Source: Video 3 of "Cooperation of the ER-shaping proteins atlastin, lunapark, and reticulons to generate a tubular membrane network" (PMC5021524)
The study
The authors use Xenopus laevis egg extracts and human U2OS cells to examine how the membrane-fusing GTPase atlastin (ATL), the reticulons and lunapark influence the shape of the endoplasmic reticulum (ER).

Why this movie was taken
To follow an already formed ER network in real time while an ATL inhibitor arrives, with little mechanical disturbance. There are no cells: an interphase ER network was assembled from crude egg extract in a microfluidics chamber. Egg cytosol with an energy-regenerating system and 5 µM cytATL-GFP (a dominant-negative cytoplasmic fragment of Xenopus ATL) was then slowly perfused in (about 0.5 µL/min, from several ports). Single greyscale panel: membranes stained with the lipophilic dye DiIC18; the GFP signal is not shown. Blue arrow labelled cytATL: one perfusion port. Yellow arrowheads: events marked by the authors. Spinning-disk confocal, one frame per 10 s for 9 min; no printed clock. When the inhibitor reaches this field is not stated. Scale bar 5 µm.

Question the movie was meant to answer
What, if anything, happens to a preformed ER network when cytATL is introduced, and where in the field?

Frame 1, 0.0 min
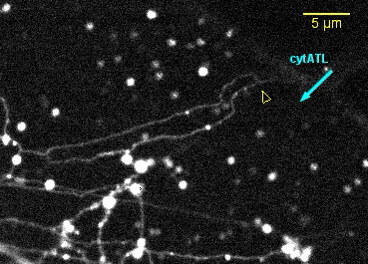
The membranes here are endoplasmic reticulum rebuilt from frog egg extract: narrow tubules joined at junctions into a network, with no cell around it. In other work, reticulons and related proteins stabilise the high curvature of the tubules, while ATL molecules on apposing membranes pair, using GTP hydrolysis to pull the membranes together and fuse them. Continued fusion makes new junctions and offsets their loss as tubules slide, retract or break. The perfused cytATL lacks a membrane anchor and should occupy endogenous ATL in unproductive pairs, so the experiment asks whether a finished network still needs active ATL to persist.

At this moment the network is present but sparse. DiIC18 traces continuous tubules, including two long, little-branched ones that run toward the port and end in a thin loop beside the arrowhead. Junctions are more numerous deeper in the network, away from the port. Bright bodies sit on several tubules and nodes, and others appear unattached; because the dye stains any membrane, these could be vesicles, membrane clumps or other organelles, and they are not by themselves evidence of fragmentation. Since cytATL-GFP is not shown, I cannot tell whether inhibitor has already reached these outer tubules, so this is a reference state rather than a certain pre-inhibitor baseline.

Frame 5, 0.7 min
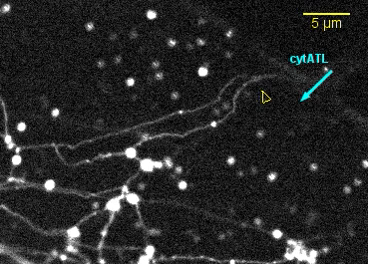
The ER network is still intact and mobile, with no clear breaks or retraction even in the tubules nearest the port. The junction bridging the two long tubules slides and its short connecting arm stretches into a slanted strand, yet both ends stay attached. Small bright bodies on the two tubules shift about 0.6 µm in opposite directions, which one-way flow from the port cannot easily explain; membrane tension, thermal fluctuation or motors on microtubules in the extract are likelier, but the dye cannot distinguish them. The unattached bodies hold still while the network's nodes creep about 0.8 µm, so those bodies are probably stuck to the glass and cannot report flow.

Near the arrowhead, the tubules run close together for the first 20 s, then spread apart without leaving a visible cross-link. That could be an unproductive contact, but they may simply have overlapped in projection, so it is not evidence of blocked fusion. Their outer end still reaches toward the port. Either too little cytATL has arrived, or existing junctions outlast the loss of ATL activity for a while.

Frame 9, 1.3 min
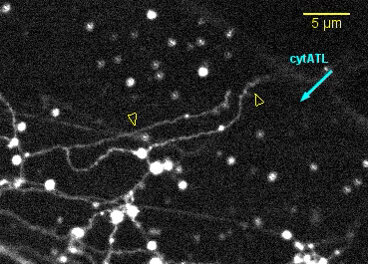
The network has probably lost its first connection, at its outer edge on the port side. The upper of the two long tubules still arches over to meet its neighbour at 1.2 min. Ten seconds later it stops about 2 µm short, in a free end beside the neighbour, which still reaches toward the port. This looks like a junction releasing and the tubule recoiling; if cytATL has arrived, blocked ATL could not refuse the contact, though junctions also release spontaneously and the tip could lie out of focus.

Deeper in, connections hold. The bridging arm stays attached but slackens into a U, suggesting lower tension. At the second arrowhead a faint tubule becomes visible and meets the upper tubule, either a new junction, implying local fusion still works, or a crossing.

The network's nodes slide a further 0.8 µm, obliquely across the line to the port rather than away from it, while the stuck bodies hold still. Something other than a push from this port is therefore moving the ER.

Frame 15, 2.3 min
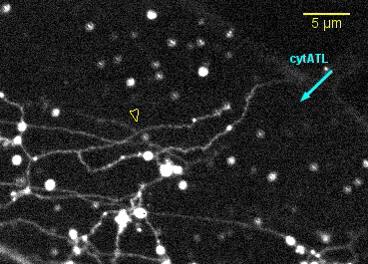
The network is remodelling rather than coming apart. The upper long tubule now clearly has a free end: its upturned tip folds down within about 20 s, then stays nearly in place without rejoining its neighbour. The tip may be anchored or under little tension, and failure to refuse fits ATL inhibition but does not show it, since the neighbour is not visibly touching it.

At the second arrowhead, the faint tubule sharpens and appears joined to the upper tubule, but a faint strand also continues past toward the lower one. By 2.2 to 2.3 min a second, still fainter tubule also reaches the upper one right under the arrowhead. Some contacts here may be crossings in depth, and a new fusion remains unproven.

The network's nodes shift a little under 1 µm, mostly toward the port's side, while stuck bodies stay put, so a simple push from that port is unlikely; flow from other ports or motors could act. The bridging arm draws from a U into a sharp V, suggesting renewed tension or a pinned corner, and its junctions hold.

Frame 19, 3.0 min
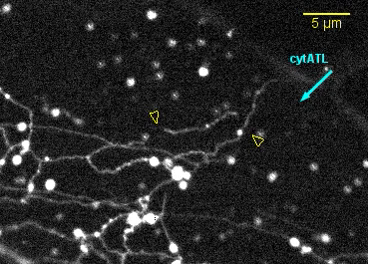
The network has begun to break up at its port-side edge. From 2.5 min the upper long tubule, already free at its outer tip, lies across a bright body that is fixed to the glass; at 2.8 min it thins beside that body and by 3.0 min it has parted there. A stub of about 3 µm stays on the network and a segment of roughly 8 µm is detached, unless a link lies out of focus. Snagging on a fixed body while the network slides could have strained the tubule. The segment stays extended, so it is probably held by microtubules or glass.

Meanwhile, the fainter of the two tubules meeting at the arrowhead has a free tip by 2.5 min and retracts about 4 µm by 3.0 min. It either released or never fused. The other faint tubule still meets the upper one.

Both losses, without visible refusion, fit ATL inhibition. But blocked fusion alone would not cut a tubule. In other work reticulon cut membrane tubes while they were being stretched, not at rest, and atlastin fusion offset such cuts (PMC6876568), so strain plus reticulon is a possible trigger. I am guessing that cytATL has arrived.

The lower long tubule and bridging arm remain connected. A straight free-ended tubule now projects beside a large node, so motor-driven extension may continue, though it could have moved into focus.

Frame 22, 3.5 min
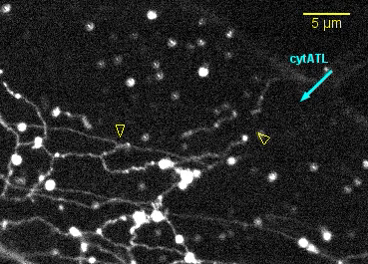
The network has lost its second long tubule at the port-side edge, so fragmentation is spreading. The lower tubule is continuous through 3.3 min. By 3.5 min it has parted just outside the small bright body, which now caps the network-side end, and a gap of about 3 µm has opened, suggesting that it was under tension. As with the first break, the site is beside a bright body, but this body had been riding along with the tubule whereas the first was fixed to the glass. The two cases therefore need not share a cause.

The earlier break has not healed. Its stub retracts into the network to about 1 µm and gains a bright tip, probably as membrane is reabsorbed. The detached segment shortens from its network-side end, from roughly 8 to 6 µm, and becomes beaded.

Deeper polygons persist while shifting about 0.7 µm toward the port. Repeated loss without rejoining at the port-side edge strengthens the case for cytATL arrival, though blocked fusion still does not explain the cut itself. But as new network slides into view at the edge far from this port, a tubule there already shows a free end about 1 µm from its continuation, so loss is not confined to this side. The straight tubule beside the large node was gone by 3.2 min, weakening my suggestion of sustained motor-driven extension.

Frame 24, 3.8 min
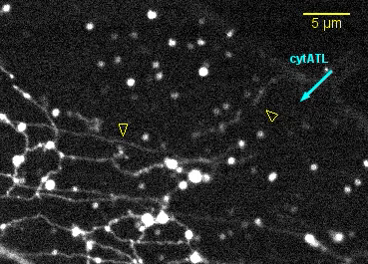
The cut upper tubule keeps shrinking back into the network, and its remnant has now come away from the faint tubule it crossed. Under the second arrowhead, that remnant still meets the faint tubule at 3.7 min, then by 3.8 min ends in a knobbed stub of about 1.3 µm, with a narrow gap between them. The faint tubule stays continuous, and the bridging arm on the other side of the same base holds. If the contact was fused, a three-way junction has opened; if it was only a crossing, the broken tubule has simply retracted past it. Membrane tension probably draws the remnant in either way, and without working ATL it could not refuse.

Nearby, the large node resolves into separate round bodies as its irregular mass loosens. This could be early vesiculation of membrane, or clustered bodies moving apart. The tubule at the edge far from this port stays parted, with a gap still near 1 µm. Neither outer break has visibly rejoined, and the detached pieces are fainter and patchier. Stuck bodies sharpen in the same 10 s, so the plane of focus has shifted toward the glass and some of that fading is probably focus. Deeper polygons remain connected, so the losses seen so far are at the network's edges.

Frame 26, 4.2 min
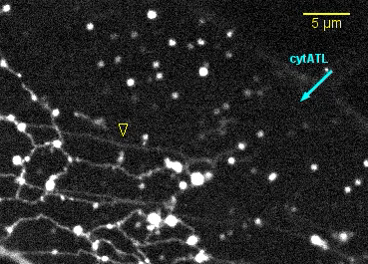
The two detached outer pieces are shrinking and dimming, while the attached network relaxes around the remnant that came free. The segment by the first arrowhead is still a faint line at 4.0 min, its network-side end drawn in toward the port, and by 4.2 min only a few weak puncta remain, one of them a body fixed to the glass. The other piece, cut from the upper tubule, becomes a hazy strand. The stuck bodies have been sharp since 3.8 min, which means that the plane now lies nearer the glass; tubules floating above it would blur, so I cannot tell breakup into vesicles from drift out of the plane. Retraction of cut ends unable to refuse would also fit.

At the second arrowhead, the remnant persists as a side stub of about 1.5 µm, close to the faint upper tubule but not visibly rejoined. Its base opens from a tight bend to a shallow one, suggesting that the lost contact had been pulling on it.

Deeper polygons persist and shift roughly 0.6 µm toward the port. The upper tubule now appears to reach a strand beside the bright node, so some contacts still form, but fusion there is unproven.

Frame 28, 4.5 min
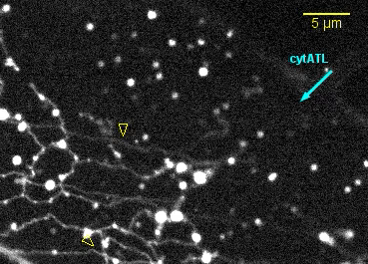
The ER network still has loose ends that shift faster than they rejoin. At the second arrowhead, the side stub curls into a hook at 4.3 min. By 4.5 min a short piece nearly 2 µm long lies there apparently free, while its parent tubule runs on continuously about 1 µm away. Either the remnant has pinched off at its base too, or its link has swung out of the thin plane in focus.

At the network's edge far from the marked port, the tubule already parted by 3.5 min separates further, its gap opening from about 1 µm at 4.2 min to nearly 2 µm at 4.3 to 4.5 min, so the two sides are no longer holding together. Loss is therefore not confined to the side facing this port; inhibitor could also come from other ports, or tubules may part without it.

The piece cut from the upper long tubule shows again as a faint curved thread several micrometres long, so it is still a tubule and had partly left focus. The piece cut from the lower one has drawn up into a patch of about 2 µm beside a fixed body. Deeper polygons persist; no clear break is yet visible at the new arrowhead.

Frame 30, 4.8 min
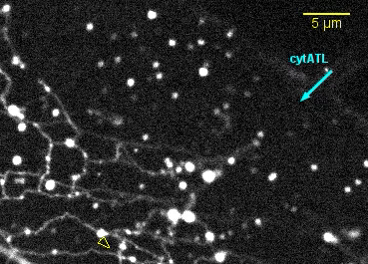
The ER network may be regaining a connection here. At 4.7 min the base of the short piece at the first arrowhead meets the parent tubule again, and its upper end lines up with the tip of the faint tubule that retracted earlier. By 4.8 min that tip has drawn away, and the piece stands as an upright arm between the parent and the fainter tubule above, with the parent's port-side part now appearing to leave near the arm's top. Either the base link had been out of focus, or fusion re-formed it, suggesting incomplete ATL block; overlap in depth also remains possible.

Meanwhile, the attached network slides about 1–1.5 µm toward the port, mostly in the last 10 s. Its tubules slip off several fixed bodies without breaking, so those bodies were touching the ER rather than built into it, and contact with one is not enough to cut a tubule. A deep polygon straightens, suggesting tension. Detached pieces shrink or fade further. Tubules near the lower arrowhead look patchier, but motion blur or focus could explain that.

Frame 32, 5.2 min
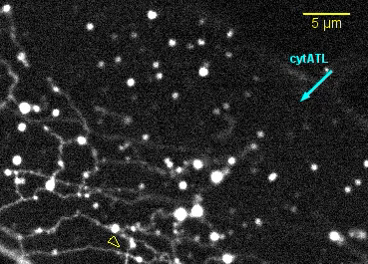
The ER network is losing junctions deeper in, again by one arm letting go. At 4.8 min a tubule meets the large node and a faint cross-strand. By 5.0 min it has let go and ends in a bright, knobbed free tip, which then stays about 3 µm from the node, while the node and cross-strand appear to remain linked. This release suits a junction that cannot refuse once it opens, as expected if ATL is blocked, though cytATL remains unseen.

The upright arm did not keep its base: it parts from its parent tubule by 5.0 min and shortens to a fragment of about 1 µm, while the parent's deeper part runs straight beneath it. A faint oblique strand still seems to run from near the arm's top down to the parent's port-side part, so this spot has changed its links rather than clearly lost them all.

The network moves roughly 1 µm toward the port, and detached pieces drift with it, so flow from other ports or a moving cytoskeletal gel fits better than pulling through ER tubules. In other frog egg extract, ER moves together with microtubules and actin as one gel (PMC7759381). One polygon snags and kinks against a fixed body but stays connected. No clear break is visible at the arrowhead.

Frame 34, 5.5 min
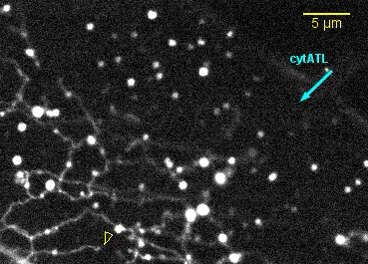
The ER network has lost another junction arm, now in its deeper region well away from the marked port. At the arrowhead, the long lower tubule still reaches its junction at 5.3 min. By 5.5 min it ends freely, leaving a gap of about 3.5 µm with only a small remnant on the junction side. The network on either side moved about 1 µm in the same direction, so the gap comes mainly from the tubule shortening rather than its ends being pulled apart. Such fast recoil suggests membrane tension drew the arm back once its base pinched off. If cytATL is blocking ATL, the tip could not refuse; whether ATL also helped hold the junction together remains a guess.

The tip that let go at 5.0 min is still about 3 µm from the large node. Neighbouring polygons persist, though one junction slides off a large stationary body, another sign that such bodies need not be ER nodes. Loss remains selective, spreading junction by junction.

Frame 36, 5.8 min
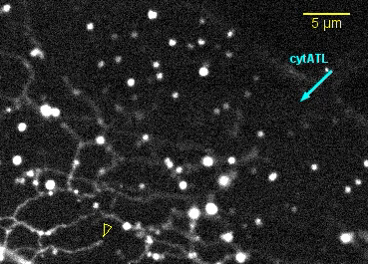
The ER has not repaired the junction that opened at the arrowhead. The freed tubule remains a blunt, unbranched end, and its gap widens slowly to about 4.5 µm because the tip lags while the surrounding network slides about 1 µm toward the port. The large recoil was over by 5.5 min; little further shortening suggests that the released tension was largely spent, or that drag now holds the tip. A free end that finds no partner fits blocked ATL fusion, but it has not visibly touched one, so this does not test fusion directly.

The tip released at 5.0 min also remains separate from the large node, though now only about 2.5 µm away. In the polygon between them and the arrowhead, the link below a small bright body fades. This may be another opening, but that whole side dims while stuck bodies stay sharp, so those tubules have probably moved out of the plane. The deeper polygons beside the arrowhead hold together, showing that loss of connections is still piecemeal.

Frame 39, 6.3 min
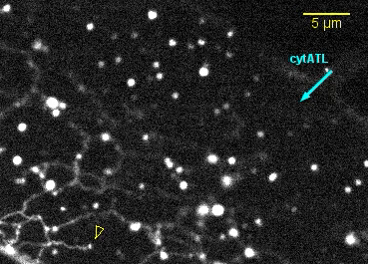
The freed tubule keeps shortening without a partner, while the junctions around it hold. Beside the arrowhead, it goes from about 6.5 to 4.5 µm, mostly by 6.0 min, while its base moves about 0.8 µm toward the port. I was too quick to call its recoil spent: the arm is being reabsorbed in bouts, probably by membrane tension. Its tip now carries a bright knob, either gathered membrane or an attached body, and meets no partner, so fusion remains untested there.

Closer to the port, the short arm joining a polygon's wall to a round bright body that moves with it dims at 6.0 and 6.2 min but never quite vanishes, and can be traced again at 6.3 min, so that polygon has not opened. The link I saw fading on its other side returns at 6.2 min, so that too had left the plane. A tubule that had touched a body fixed to the glass now slides past beneath it, unbroken. Small polygons nearest the arrowhead also remain closed. Apart from the released arm, the existing junctions here are surviving, so if ATL is blocked, junctions do not simply come apart without it.

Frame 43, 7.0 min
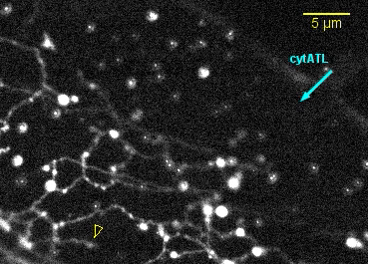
The ER network has not regrown here: the focus moved, and most of the apparent gain is older membrane coming back into view. At 6.8 min the bodies stuck to the glass sharpen to points while the tubules almost vanish; by 7.0 min those bodies blur into rings, and crisp polygons and long strands toward the port appear. Membrane rebuilding is unlikely to restore so much in 10 s. The ER therefore lies at a different depth from the glass, probably above it, and the dimming of the port-side network since 3.8 min was largely the plane lying too near the glass.

This makes a useful test of earlier losses. The polygon nearest the large moving node is closed, and the strands running on from it toward the port are still there. The two long outer tubules do not come back: all that shows of their detached pieces is a blurred patch about 1.5 µm long, so they shrank, broke up or drifted away. The release at the arrowhead also survives. Its arm still ends freely, now roughly 4 µm long and somewhat blurred, while neighbouring tubules are continuous. Failure to reconnect for about 1.5 min fits blocked ATL, without proving it. Much of the network remains joined and still creeps about 1 µm toward the port, so disassembly is less advanced than it seemed.

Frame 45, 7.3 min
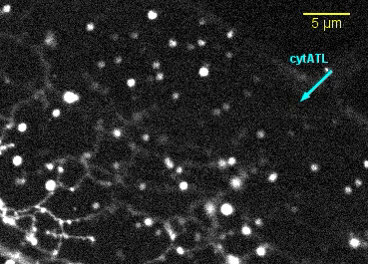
The freed ER arm has gone nearly two minutes without rejoining, and its own network is now crisp enough to judge. Its knobbed tip stays nearly level with its earlier position while its base advances about 0.6 µm toward the port, shortening the arm from about 4 to 3.4 µm. The tip therefore seems held or dragged while membrane drains into the parent tubule, as tension would do. It meets no partner, so fusion is still untested. On the far side of the parent, a short continuation now ends in a small knob about 1.5 µm from the neighbouring bright mass. At 7.2 min a blurred strand seemed to reach that mass, so a second release is likely, with defocus or overlap as the alternative.

The port-side polygons were still joined at 7.2 min, so their fading at 7.3 min is focus, not vesiculation. I should refine my depth argument: tubules and stuck bodies are sharp together here, so the network is probably tilted, with its port side lying off the glass.

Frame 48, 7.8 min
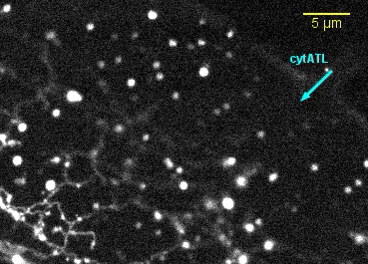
The freed ER arm has stopped shortening and now carries more visible tubule, although it still has no partner. Its knobbed tip opens into a short bar at 7.5 min, a hook at 7.7 min and a thin right-angled limb of about 1.6 µm by 7.8 min, bringing the visible arm to roughly 4.5 µm. The knob was probably a coiled or depth-oriented tubule swinging into the plane, so part of the shortening I credited to membrane draining was hidden length; a motor pulling the tip could also do this.

The stub across the parent tubule remains attached through 7.7 min, then shows at 7.8 min as a small beaded piece set slightly apart. One frame cannot tell pinching off from a link that has tipped out of the plane, and the way the arm's tip unfolds shows how easily tubule hides in depth. The crossing had resolved into two offset junctions, showing that surviving junctions remain mobile.

Neighbouring polygons largely persist as the network moves nearly 1 µm toward the port, so fragmentation stays piecemeal, consistent with blocked ATL.

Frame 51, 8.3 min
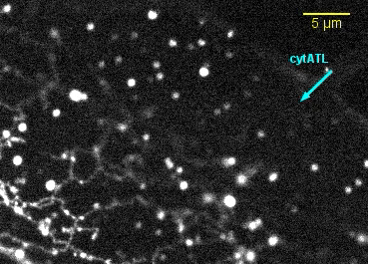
The network is mostly holding its connections. The beaded piece across from the freed arm is, by 8.0 min, a curved tubule reaching the parent, and it still meets it at 8.3 min. A link hidden in depth for one frame is likelier than release and refusion within 10 s, though refusion would argue against complete ATL block.

The freed arm is shortening again. Its end limb drops from about 1.6 to 1 µm and thickens, mostly after 8.0 min, so the tip may be folding up again rather than all of that membrane draining into the parent. It has now found no partner for nearly three minutes.

The network shifts another 0.6 µm or so toward the port. One link bends around a fixed body, apparently without breaking, and the polygon above it persists. With no clear new loss, surviving junctions evidently tolerate some strain; if cytATL is acting here, failure depends on occasional releases.

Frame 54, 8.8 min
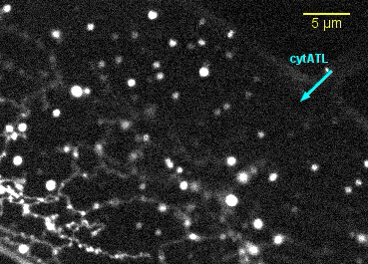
The ER network has probably opened one more polygon, while a link under strain came through intact. In the polygon above the fixed body, the arm joining its lower junction to its port-side wall is continuous at 8.3 min. By 8.5 min it is a knobbed stub about 1 µm long, which persists. A faint strand just above the knob seems to span the gap again at 8.8 min, so defocus, overlap or refusion could still explain the break.

The link that bent around the fixed body has slid clear unbroken as the network moved another 0.7–0.8 µm toward the port, showing that surviving tubules withstand snagging.

The freed arm crumples into a wavy tubule, still without a partner. The parent tubule's link to the long lower tubule, clear at 8.7 min, can no longer be followed, but one frame cannot establish a break. Overall, much of the deeper network remains joined: loss is partial and mostly without lasting repair, consistent with ATL inhibition, though cytATL's arrival remains inferred and there is no uninhibited control here.

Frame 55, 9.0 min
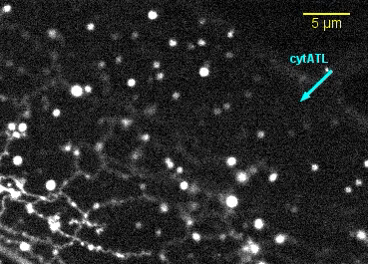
The ER network ends the movie still joined through much of its deeper region. The parent tubule's link to the long lower tubule, which I could not follow at 8.8 min, is visible again, so that was most likely focus, not a break. The short stub across from the freed arm meets the same crossing, further evidence that it never pinched off.

The parent tubule's bent upper stretch straightens within 10 s as nearby nodes creep 0.3–0.4 µm toward the port, so surviving junctions still carry tension. The freed arm stays attached to it, folded back at its tip and unpartnered about 3.5 min after release. The polygon's knobbed stub remains, with only a hazy strand beyond it, so I cannot call that arm broken or refused.

Overall, the network shows occasional losses with no proven lasting repair, as expected if it needs continuing ATL-driven fusion to replace them. The first timed breaks were on the port side and later ones deeper and uneven, but a tubule at the far edge was already parted when it came into view at 3.5 min, so the order does not trace an advancing front. Without the cytATL signal or an uninhibited control, this movie supports that idea but cannot prove it.

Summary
This ER network, assembled from egg extract, consists of tubules under tension joined at three-way junctions. In other work, reticulons stabilise tubule curvature and ATL fuses tubules to make new junctions, offsetting losses. At 0.0 min two long tubules reach toward the port. The upper one gains a free end by 1.3 min and parts at 3.0 min; the lower parts at 3.5 min, and neither visibly rejoins. A fainter tubule lets go near the upper one at 2.5 min and retracts about 4 µm. The root of the cut upper tubule comes off the strand it crossed at 3.8 min. Arms then release farther in at about 5.0 and 5.5 min. The last recoils, leaving a knobbed, folding arm that stays attached at its base and finds no partner through 9.0 min. Much of the deeper network stays joined while sliding toward the port's side. The plane of focus moved toward the glass at 3.8 min and came back at 7.0 min; polygons that had dimmed were then still closed, but of the detached outer pieces only a short blurred patch was left. They shrank, broke up or drifted off; conversion to vesicles was not established.

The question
Partly answered. The preformed network loses connections, most clearly at its port-side edge (3.0 to 3.5 min), then at single junctions farther in (5.0 and 5.5 min), with no proven lasting repair. The frames at 3.5, 5.5, 7.0 and 9.0 min show it best. This fits cytATL blocking the fusion that replaces lost junctions: in human cells cytATL cut successful tubule attachments from 81% to 47% (PMC5587084), so both some failures without it and some fusion with it are expected. An inward-moving front is not shown: an edge tubule far from this port was already parted when it came into view at 3.5 min, and there were other ports. The cytATL signal is hidden, there is no buffer-perfused control, and focus varied. The movie therefore shows partial fragmentation, but cannot prove its cause or show complete disassembly.

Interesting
1. Both long tubules were cut beside small bright bodies (3.0, 3.5 min), but the first body was fixed to the glass and the second rode on the tubule. Blocked fusion alone does not explain a cut. Snagging or stretching might: in other work reticulon cut tubes as they were elongated, not at rest (PMC6876568). The breaks are fairly certain, the cause a guess; other tubules slid off fixed bodies unbroken. Score breaks against local strain, with and without reticulon depletion.

2. The network slid about 10–12 µm toward the port's side, up to about 1 µm in 10 s, while bodies stuck to the glass stayed put. The motion is certain, its cause unknown: flow from other ports, motors or a moving gel, as other egg extracts show (PMC7759381). It may itself strain junctions. Image microtubules and free tracer beads, add nocodazole or a dynein inhibitor, and repeat without cytATL.

3. The arm freed at 5.5 min recoiled into a knobbed end that later opened into a folded limb (7.5 to 7.8 min), suggesting that some membrane is stored there rather than drained into the network. I am moderately sure, since tilt in depth could mimic this. Fast three-dimensional imaging of a luminal and a membrane marker would tell.

